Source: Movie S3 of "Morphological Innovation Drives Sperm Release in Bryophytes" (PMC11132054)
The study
The authors examine how the antheridium (male organ) of the moss Physcomitrium patens discharges its sperm in water, using high-speed and time-lapse imaging, 3D reconstruction, cell wall measurements and a mutant, and compare it with the liverwort Marchantia polymorpha.

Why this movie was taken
It is part of the basic description of sperm discharge in P. patens, and concerns a sperm cell already released from an antheridium. Sperm of this moss carry two flagella. Antheridia were isolated by hand from gametophore tips and placed in pure water on a slide, then imaged on an upright light microscope with a colour camera. The legend names no mutant or treatment, so this is presumably wild type (Gransden strain). Single panel, transmitted light; no fluorescent marker or stain is mentioned. The objects visible in the field are not labelled. The first and last frames show different fields, so the view may have been moved during recording. No clock is printed and the frame interval is not stated for this movie. Scale bar 5 µm.

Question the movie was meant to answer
What does an individual sperm cell do in water after its release from the antheridium?

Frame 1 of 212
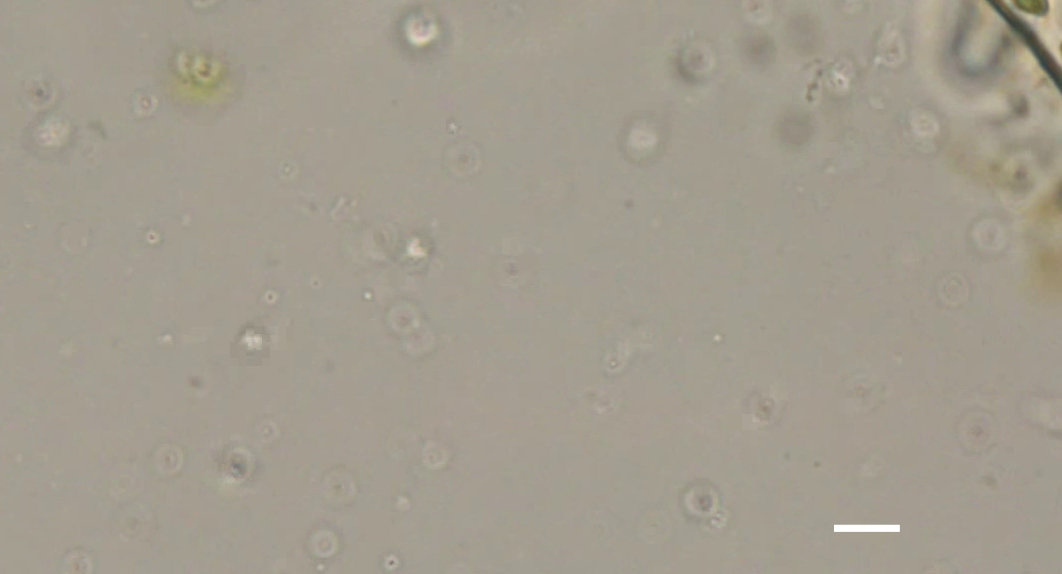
The system is a moss sperm cell newly out in water, with only its own flagella to carry it to an egg. In P. patens, a swollen tip cell of the antheridium bursts on taking up water. The mature sperm is a slender, coiled cell with a condensed, elongated nucleus, almost no cytoplasm and two flagella that arise at its front end and wind round the body; it is released inside a thin, spherical "vesicle" wall (PMC8128824). It probably has to leave that wall before its flagella can extend and pull it through a water film to an archegonium. The movie asks what one released cell does in pure water, without female tissue nearby as a cue.

Discharge has already happened here. Pale, round bodies roughly 3 µm across lie scattered through the water, several with a ring-like rim and inner structure, which fits sperm still in their vesicles, though empty vesicles or cytoplasmic remnants would look similar in unstained transmitted light. Smaller granules are probably cell debris, and the blurred green body is probably plastid material from broken jacket cells. The tissue at the field's edge may be the antheridium. No flagellum or extended sperm is clearly resolved, and a single frame cannot show who is motile.

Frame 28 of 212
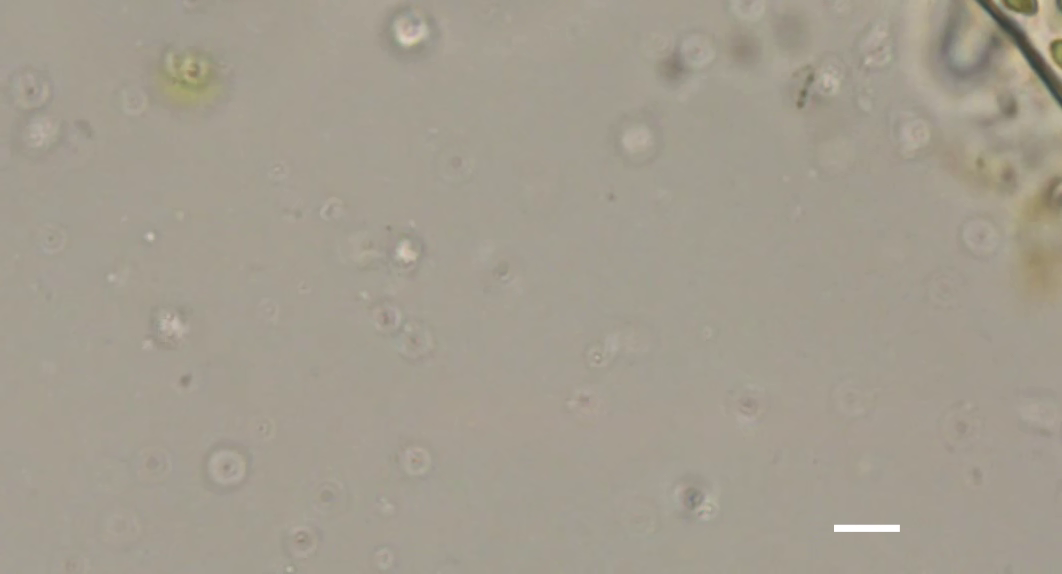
One released cell is probably propelling itself, while its neighbours only drift or jiggle. The compact, bright body in the left half of the field, away from the antheridial tissue, travels about 5 µm further from that tissue, roughly two body lengths. Nearby bodies and granules move together by less than 1 µm. Flow or stage drift would carry neighbours equally, and Brownian motion should not single out one body of this size, so flagellar beating is the likelier cause.

Its zigzag has a rhythm: the cell swings sideways by about half a micrometre or more to each side roughly every 11 frames, while its outward progress continues. It also switches between bright and faint as it goes. Such regular swinging suggests that the cell rolls about its course as it swims, as a curved cell pulled by off-axis flagella would. Faint, pale spots travel beside it from about frame 14 and change sides. They may be parts of its flagella or attached material, but no filament is resolved here. The other round bodies show no sustained travel and may be sperm not yet active, or remnants.

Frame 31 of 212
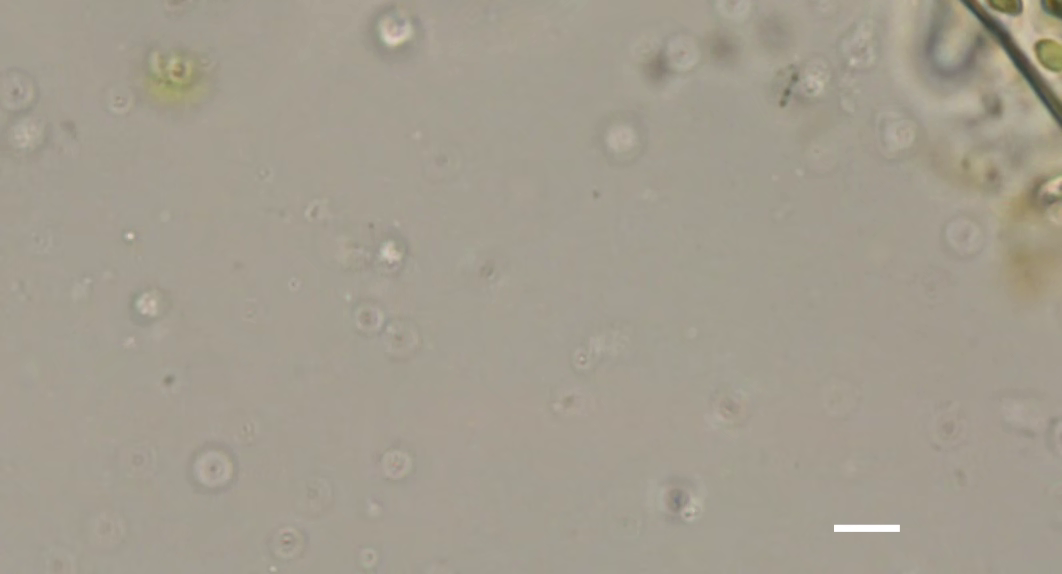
The presumed swimmer keeps moving under its own power, and this short interval catches it on a sideways swing of the wobble seen before. Relative to its neighbours it gains about 1.8 µm over three frames, mostly across its course and partly away from the tissue, with the largest step, over 1 µm, in the middle. Over the same steps it changes from a diffuse, irregular patch to a more compact body with a darker rim.

The swing comes at about the expected point in the rhythm, so it supports a cell that rolls as it advances rather than one that loses its way. A change of depth could produce some of the altered look. Faint, pale spots still lie beside the cell, but no filament is resolved.

The other bodies shift by about 1 µm together with the attached tissue, so the view or stage moved; they show no clear swimming.

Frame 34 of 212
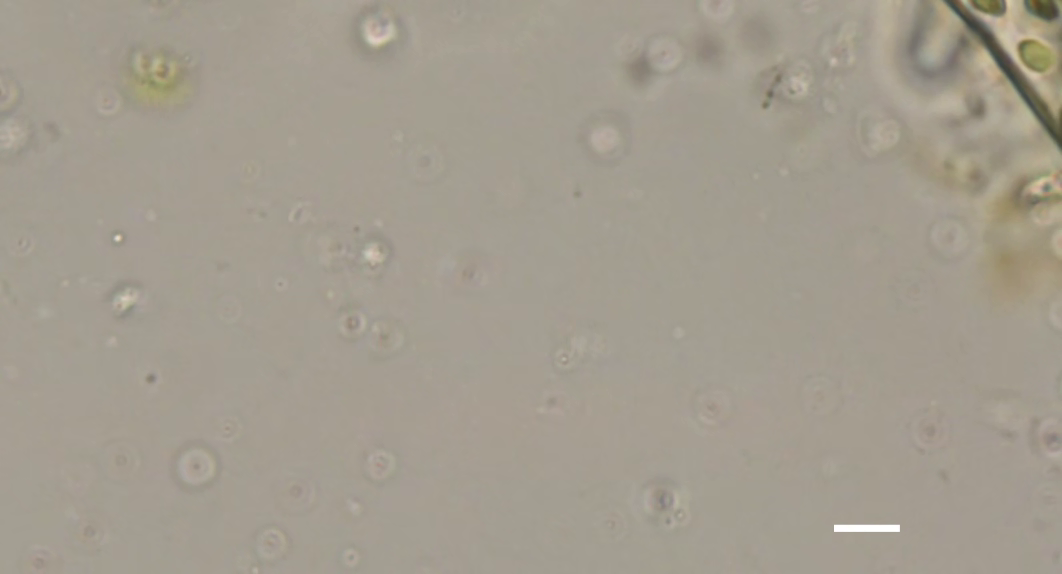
The presumed sperm is still active, although this interval gives it little net distance. Relative to its neighbours it makes one quick step of nearly 1 µm away from the antheridial tissue, then two steps of 0.3 µm or less, for a net gain of only about half a micrometre. The first step is several times larger than the jitter of nearby granules, so Brownian motion is an unlikely cause.

The slow steps come just after a sideways swing, where a wobbling path has to turn back. They therefore probably mark the turning point of the wobble and not a pause in beating. The cell goes from a slanted, stretched outline to a rounder one and back to an irregular, elongated one, as a curved body would while rolling, although focus could contribute. The flagella are not resolved here.

The other round bodies and the tissue shift together by about 1.3 µm through continuing stage drift, and none clearly swims.

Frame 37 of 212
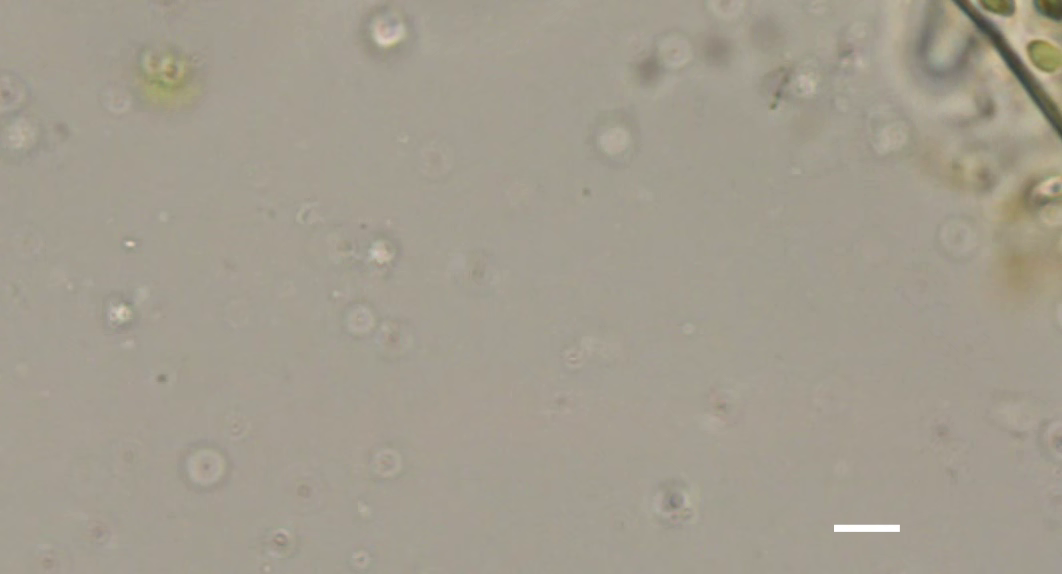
The presumed sperm swings back across its course while still gaining ground, as expected if it is rolling at a steady rhythm. Relative to its neighbours it gains about 1.5 µm in three steps of roughly 0.6 to 1 µm, shared about equally between motion away from the antheridial tissue and motion back across the path, opposite to the sideways swing seen a few frames earlier. Nearby granules barely move against one another, so flagellar thrust remains the best explanation.

The cell changes from an elongated patch to a compact body as it turns, consistent with a curved cell rolling. However, stationary round bodies also change contrast here, so outline alone is weak evidence; the recurring side-to-side path supports rolling better. A faint, pale spot lies against the cell, but no flagellum is resolved.

The remaining bodies and the tissue shift together, mainly in the last step, and none swims visibly.

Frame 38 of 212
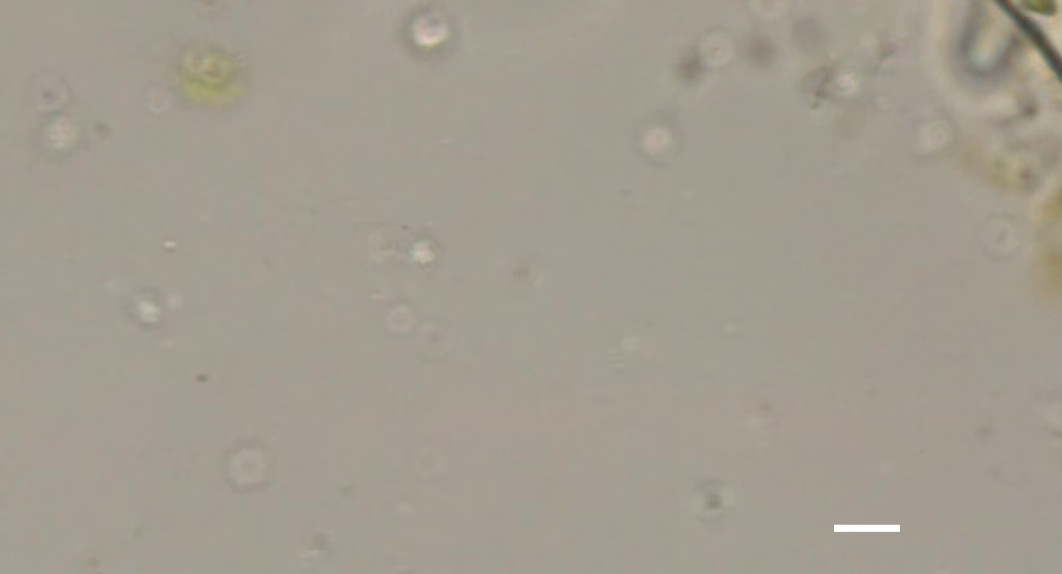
The presumed sperm keeps swimming, and its heading swings back away from the antheridial tissue after the sideways steps just before. The whole field, tissue included, shifts about 3 µm in this one frame because the view was moved. This cell lags behind that shift, leaving a step of its own of roughly 1 µm. Granules and round bodies on all sides keep their spacing to within a few tenths of a micrometre, so neither the stage movement nor a general flow explains the step. Thrust from the unresolved flagella still does.

The return to an outward course suggests that the cell's wobble averages out into net progress, although one step cannot establish a preferred direction. It remains a compact, bright body with no sign of uncoiling. Several faint objects fade out as focus changes, so its slightly altered outline says little about rolling. No other body, including the ringed ones beside the tissue, visibly swims.

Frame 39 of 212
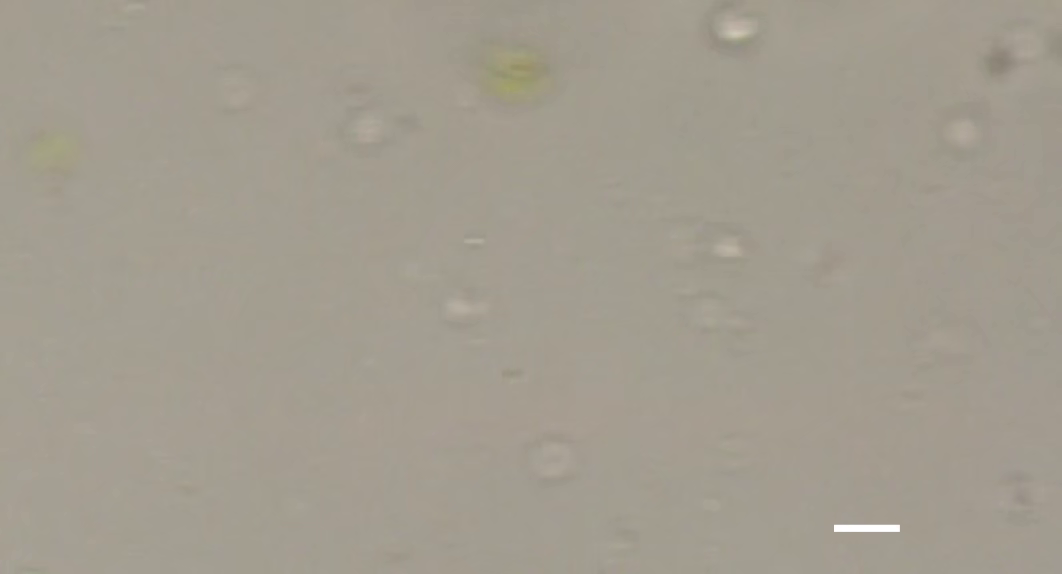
The presumed sperm is probably still swimming, but this frame cannot show which way. The view moves about 23 µm in this one frame, carrying the tissue out of sight and smearing every body along the direction of travel. The round bodies, granules and plastid-like body keep their spacing to within a few tenths of a micrometre, while this cell shifts by only about half a micrometre relative to them, less than the length of the smear. Its heading cannot be judged from so small a shift, and nothing suggests a real reversal.

The cell's stretched outline is shared by nearby granules, so it is not a change in the cell. A second plastid-like body and another round body come into view on the far side from the tissue, showing that such material is scattered well away from it. None of these other bodies visibly swims.

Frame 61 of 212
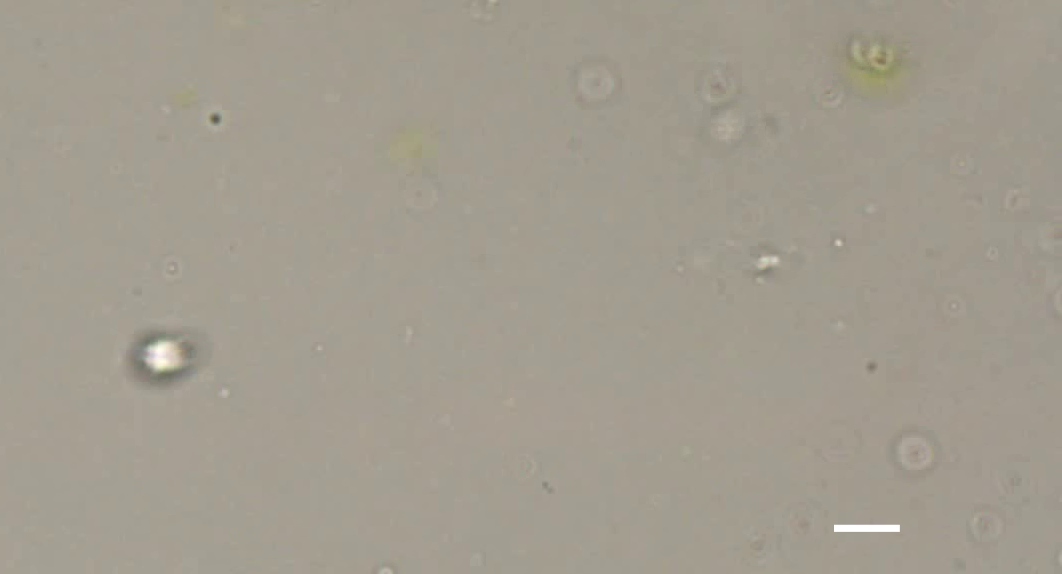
The presumed sperm's rolling swim adds up to real travel: it gains about 5 to 6 µm relative to its neighbours, away from where the antheridial tissue lay and also steadily to one side. The nearby granule and the ringed bodies keep their spacing to well under 1 µm, though the view shifts again near the end, so flow is an unlikely carrier. The path swings from side to side about once every 12 frames, and progress from one swing to the next is fairly even, about 3 µm each time. This supports the earlier idea that the wobble averages out.

The cell alternates between a compact patch and an irregular, two-lobed shape, as expected of a curved cell rolling while its flagella beat. A pale, rounded spot repeatedly lies a few micrometres from it, often on its outward side, and keeps up with it. That suggests something attached to the cell, possibly part of a flagellum, though no filament can be followed here. A large refractile body enters view as the view moves, possibly a droplet or debris; its motility cannot yet be judged.

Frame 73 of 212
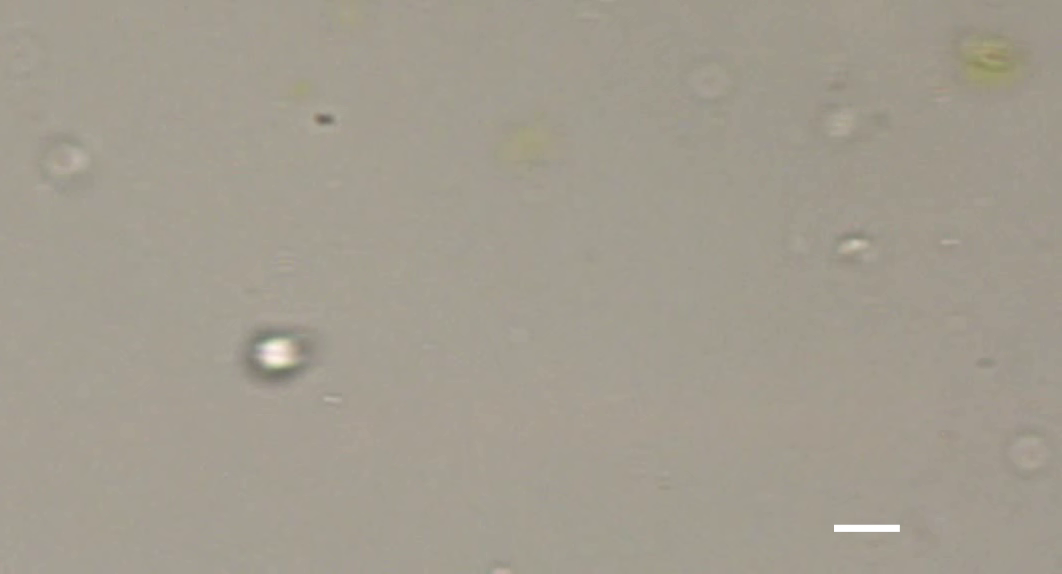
The swimmer now shows a flagellum, which makes it a sperm with good confidence. From about frame 63 a thin, curved filament runs from the cell to a pale, rounded knob several micrometres away. By frame 71 the knob has swung from beside the course to straight ahead of the cell, on the side toward which it is travelling. The cell and filament move together against fixed neighbours, so the knob is the flagellum's far end, perhaps a curled or swollen tip, and not a passing granule. In this moss both flagella arise at the front of the cell (PMC8128824), so a flagellum reaching forward and drawing the cell along is plausible.

The cell gains about 2 µm outward along a strongly curved path. Its long axis turns through roughly half a circle, mostly in one sense, while the ringed bodies hold their outline until the view jumps. This is therefore rolling or steady rotation of the body, in step with the sweeping flagellum, and not random tumbling. A second pale patch with a looped rim lies against the opposite side of the cell; it could be the other flagellum curled up, or retained cytoplasm or vesicle wall.

The large refractile body keeps its shape and spacing and is probably a droplet or debris.

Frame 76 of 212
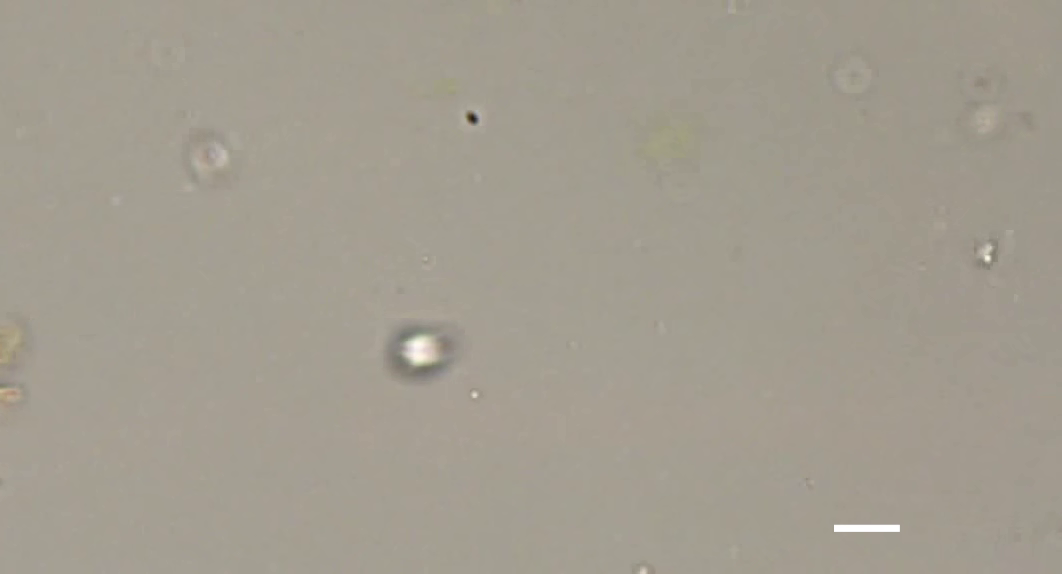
The presumed sperm keeps swimming, with its net course again away from where the antheridial tissue lay. Relative to its neighbours it gains only about 1 µm outward over three frames, with the rest of its motion sideways. This is a fraction of one wobble, so the unevenness of the steps says little about bursts of effort. The ringed bodies, dark granule and refractile body hold their mutual spacing to within a few tenths of a micrometre as the view moves, so the outward gain is the cell's own.

Some of the cell's sharpening is simply reduced motion blur, since the granules sharpen too. Once they are sharp, however, the cell still changes from a slanted, two-lobed patch to a flatter one and then a more upright cluster of bright spots, as a curved body would while rolling. A faint spot ahead of the cell may be the flagellar knob, but the filament is too faint to follow in these frames. No neighbour visibly swims.

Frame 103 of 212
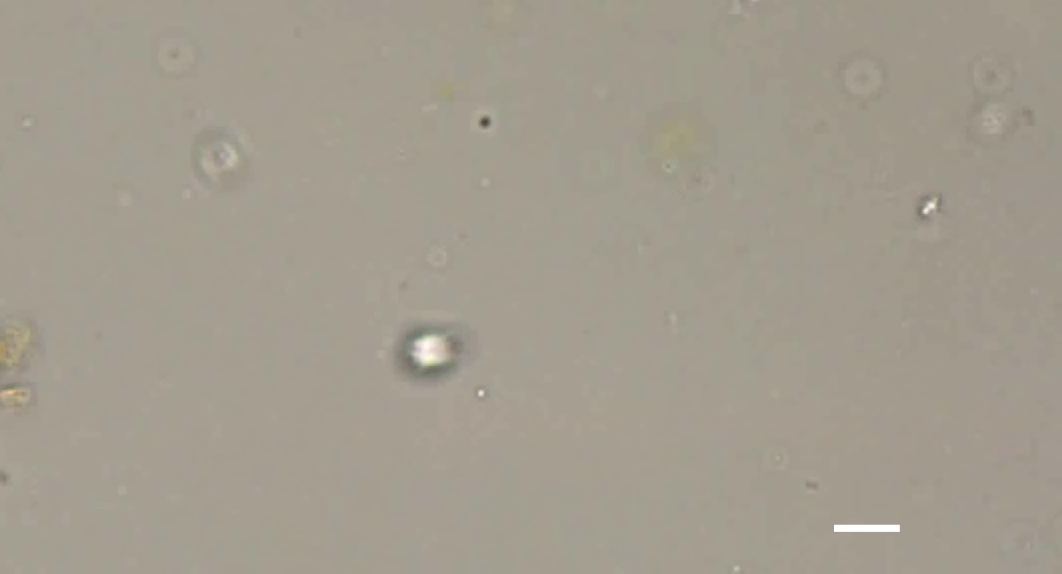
The sperm swims steadily with its flagellum reaching ahead of it. The thin filament and its knob reappear again and again: the knob points ahead near frames 84 and 95, and swings toward the side near frames 88–90 and 98–100. It thus repeats its sweep about every 11 to 13 frames. The body wobbles at the same pace, swinging nearly 1 µm to each side, and its long axis turns predominantly in one sense. Body and flagellum therefore rotate together, which is good evidence for swimming along a coarse helix or corkscrew.

The rhythm delivers about 6 µm of net travel, about three-quarters as much sideways as away from the former tissue side, at 2.5 to 4 µm per turn. The ringed bodies and the refractile body keep their spacing to about 0.1 µm, so the cell is not being carried.

By frame 97 the body shows as a small, open ring of bright spots and at other times as a short bar, as a coiled cell would seen end-on and from the side. The round patch close against it also goes round with it, often on the side away from the knob. It is attached, and could be the second flagellum curled up or residual cytoplasm. At frame 99 a separate thin line also trails from the rear, probably the second flagellum. No other body visibly swims.

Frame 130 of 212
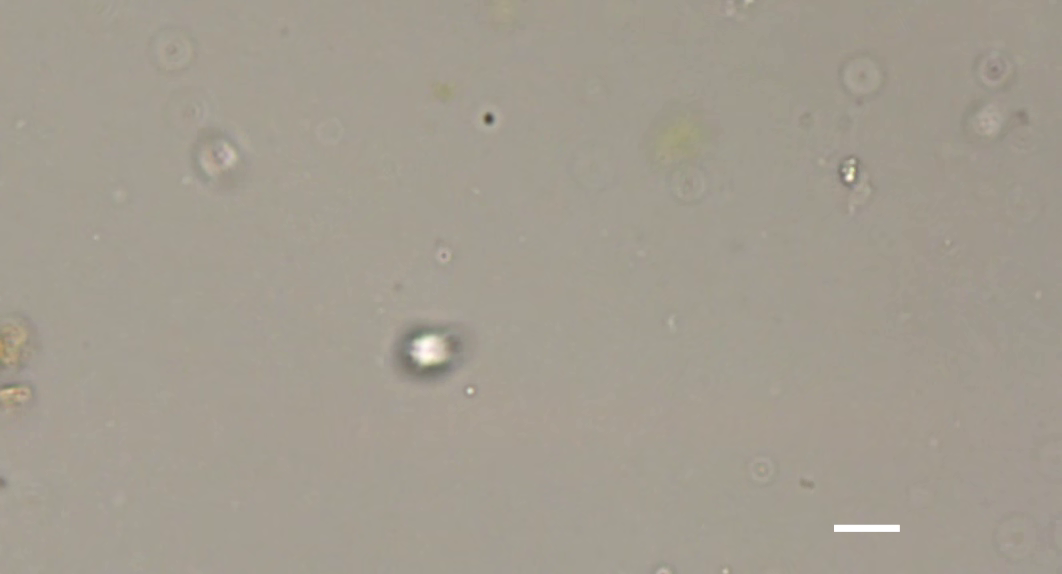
The sperm keeps corkscrewing outward, and this is the clearest view of how it does so. At frames 105–106 a filament at least 5 µm long arcs forward from the cell and ends in a small, sharp spot. Over the next frames it bends into a hook, while the end spot swings sideways and broadens into a pale disc. It is small and sharp ahead of the cell again by about frames 117–119, then broad and to the side at frames 124–125. The flagellum's tip thus sweeps in and out of the focal plane about once every 13 frames, which shows rotation in three dimensions.

The body turns with it, showing a bar, then a small open coil at frames 109 and 123–125, then a bar again. It gains about 6.5 µm, mostly away from the former tissue side. The refractile and ringed bodies stay fixed and the view does not move, so the travel is the cell's own. The pauses in outward progress are the sideways parts of the corkscrew, since each full turn still carries the cell roughly 2 to 3 µm.

At frames 127–130 a second thin filament curls back from the opposite, trailing side of the cell, very probably the other flagellum. The round patch beside the body is attached, but may be part of that flagellum or leftover cytoplasm.

